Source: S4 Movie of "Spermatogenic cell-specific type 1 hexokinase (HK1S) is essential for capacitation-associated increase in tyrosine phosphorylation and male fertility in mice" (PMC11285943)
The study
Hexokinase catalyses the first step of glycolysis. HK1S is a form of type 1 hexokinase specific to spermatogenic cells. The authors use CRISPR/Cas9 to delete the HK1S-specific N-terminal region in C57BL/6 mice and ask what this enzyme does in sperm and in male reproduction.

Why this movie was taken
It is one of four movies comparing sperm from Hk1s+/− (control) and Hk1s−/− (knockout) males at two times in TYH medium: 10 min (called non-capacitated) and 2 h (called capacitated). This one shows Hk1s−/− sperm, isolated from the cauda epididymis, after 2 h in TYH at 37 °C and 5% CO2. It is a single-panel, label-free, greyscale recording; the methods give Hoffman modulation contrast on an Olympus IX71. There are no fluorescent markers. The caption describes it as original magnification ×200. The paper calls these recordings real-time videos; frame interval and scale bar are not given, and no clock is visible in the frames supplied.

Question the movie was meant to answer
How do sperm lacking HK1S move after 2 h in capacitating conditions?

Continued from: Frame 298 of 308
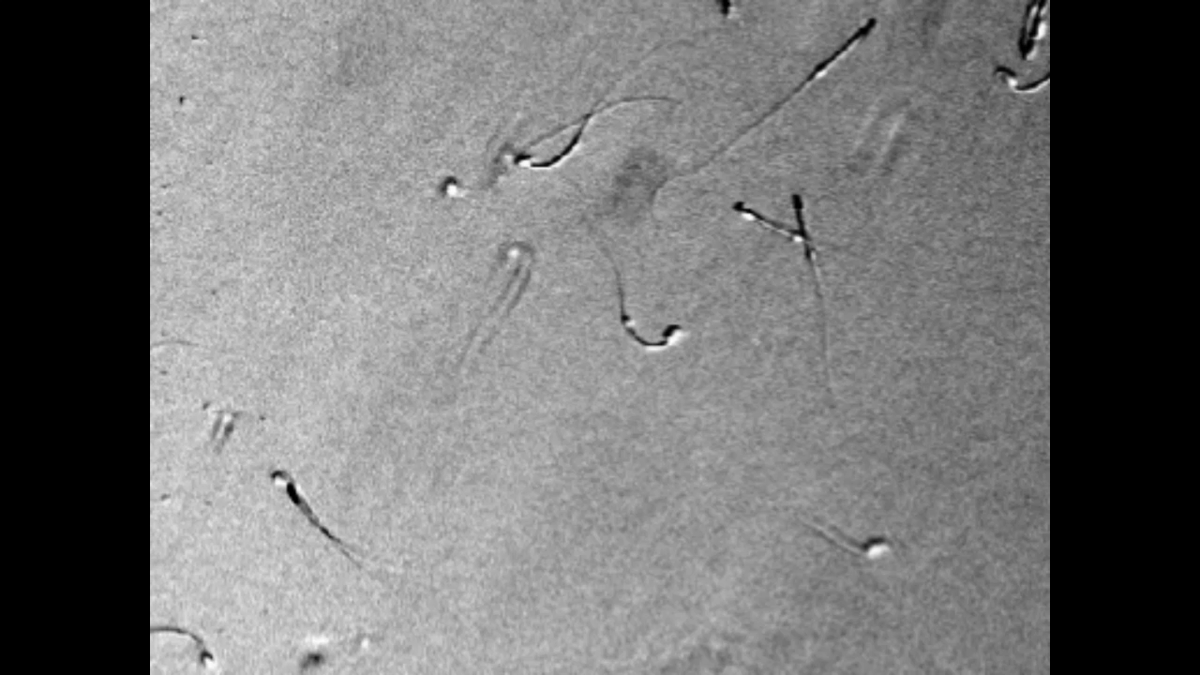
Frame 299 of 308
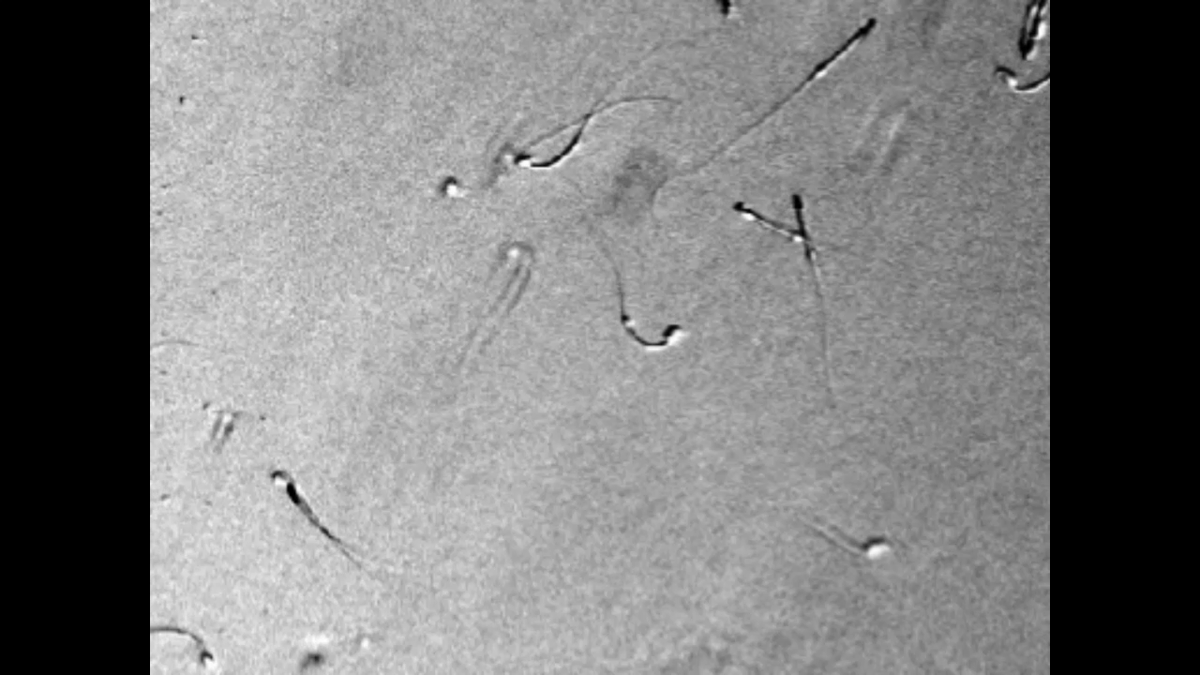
The knockout sperm show no new movement: the downward-heading sperm's deep neck hook, the two-tailed sperm's nearly closed strands and the upper-right sperm's straight tail all keep their frame 298 poses. Cells beating independently, in different phases and at different depths, would not all pause together, so this is again almost certainly a repeated image. It does not indicate ATP exhaustion or dynein locked in rigor, and it cannot show whether the deep hook belongs to a recurring, hyperactivated stroke.

The held pose does make me more cautious about the lower-right sperm and its neighbour. Their heads are clearly apart, but their midpieces meet and only one principal piece can be traced beyond that point. The second tail may run alongside the first or lie out of focus, so head-to-head adhesion remains unlikely, but I was too firm in calling their near-contact resolved; tail contact is still possible.

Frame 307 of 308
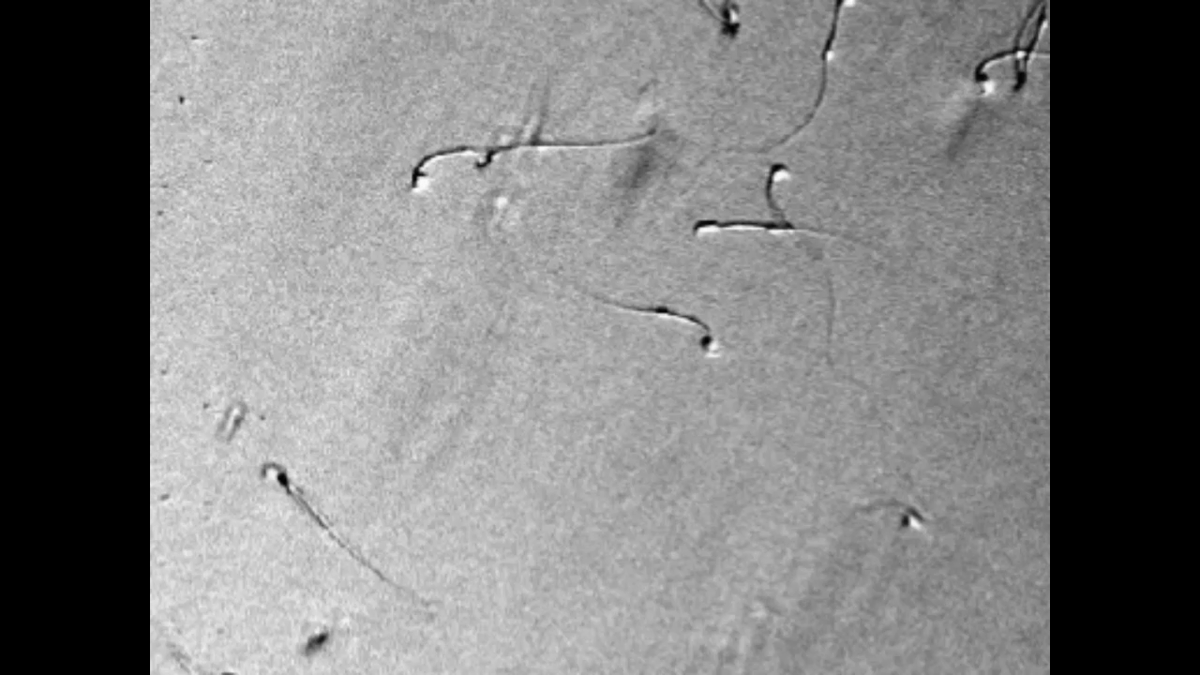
The knockout flagella still turn ATP into new bends and thrust as the movie ends. The downward-heading sperm releases its deep neck hook, passes through a shallow curve and bends the opposite way with modest headway. This weakens my hyperactivated-like reading of that hook, although rolling could also swap the apparent side. The upper-right sperm changes from straight to curved as it moves off the field edge.

For the two crossing sperm, I can now trace two principal pieces, one running sideways and one downward. Their crossing point shifts along the midpieces as both heads advance, so passing is likelier than fixed adhesion. Near the top, the trailing head's gap from the leader widens, then narrows as the leader arches, leaving close following or contact possible. The two-tailed sperm bends little and barely advances.

So without HK1S, many sperm still beat and progress after 2 h, but irregular holds and no control here leave reduced speed, beat frequency and hyperactivated fraction unmeasured.

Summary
Mouse sperm swim when dynein, fuelled by ATP, bends the flagellum alternately to each side. Midpiece mitochondria make some ATP; from other work, glycolysis along the principal piece supplies more, and HK1S normally feeds that pathway (PMC4736023). At frame 1 the knockout sperm have complete-looking flagella. By frame 40, at least six advance head-first on different headings, so they propel themselves. Through frames 67–107 bends form, reverse and clear, while cells gain up to about a third of a tail length between sampled poses. Deep neck bends appear (frames 71, 94, 298), and followed cells swing them from one side to the other (for example frames 149–185 and 251–307). New sperm keep entering and most hold steady headings; many encounters end in crossing (frames 185–307). Sperm still progress at frame 307. Standstills affecting every cell together are repeated images, a new pose arriving about every five frames, and not energy failure. Remaining ATP could come from pyruvate-fed mitochondria (TYH contains pyruvate, PMC11192932) or another hexokinase; the movie cannot tell which.

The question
After 2 h, many HK1S-lacking sperm beat and swim progressively, with bends that reverse and fairly steady headings (frames 40, 107, 146–185, 251–307). HK1S is therefore not required for every sperm to move at this time. Tracked in the same way, moving heads gained a median of about 7% of a sperm length per new image here and about 6% in the 2 h control movie, with overlapping ranges and similar path straightness. These fields thus show no obvious loss of progression. That comparison rests on one field per genotype and assumes equal recording intervals, so it does not show that motility is normal. Some knockout sperm make deep, hyperactivated-like neck bends. Reversing bends and steady paths neither prove nor exclude hyperactivation, because mouse sperm that roll, even hyperactivated ones, can swim nearly straight on average (PMC4354980). True speed, beat frequency, hyperactivated fraction and capacitation itself are not reported.

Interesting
1. One swimmer carries two tails (clear from about frame 121 to 307), which splay at frame 202 and close by 212. Two dark bodies sit one behind the other at its front, so two joined sperm are likelier than one sperm with a split axoneme. Head-joined duos and trios are known in mouse sperm (PMC4354980), and the 2 h control movie also contains sperm joined at the head, so this need not come from losing HK1S. I am fairly sure of two tails, less sure of their origin. Head and axoneme staining, electron microscopy and counts in both genotypes would test this.

2. Near the top, a trailing head stays beside a leader's flagellum while both advance (frames 266–307). The changing gap argues against rigid attachment, so this may be close following or loose contact. Confidence is low. Continuous high-speed, three-dimensional tracking could decide, with controls showing whether it depends on genotype.

3. Small spots recur about a quarter of a cell length behind the tips of several heads (such as frames 227 and 275), where the midpiece ends. They may be that junction or retained cytoplasmic droplets, which migrate to the annulus in the epididymis (PMC4554921). Control sperm show similar spots, so they are no sign of a knockout defect. Confidence in the position is good, in the identity low. Mitochondrial and annulus (SEPT4) staining, plus droplet counts in both genotypes, would separate these.

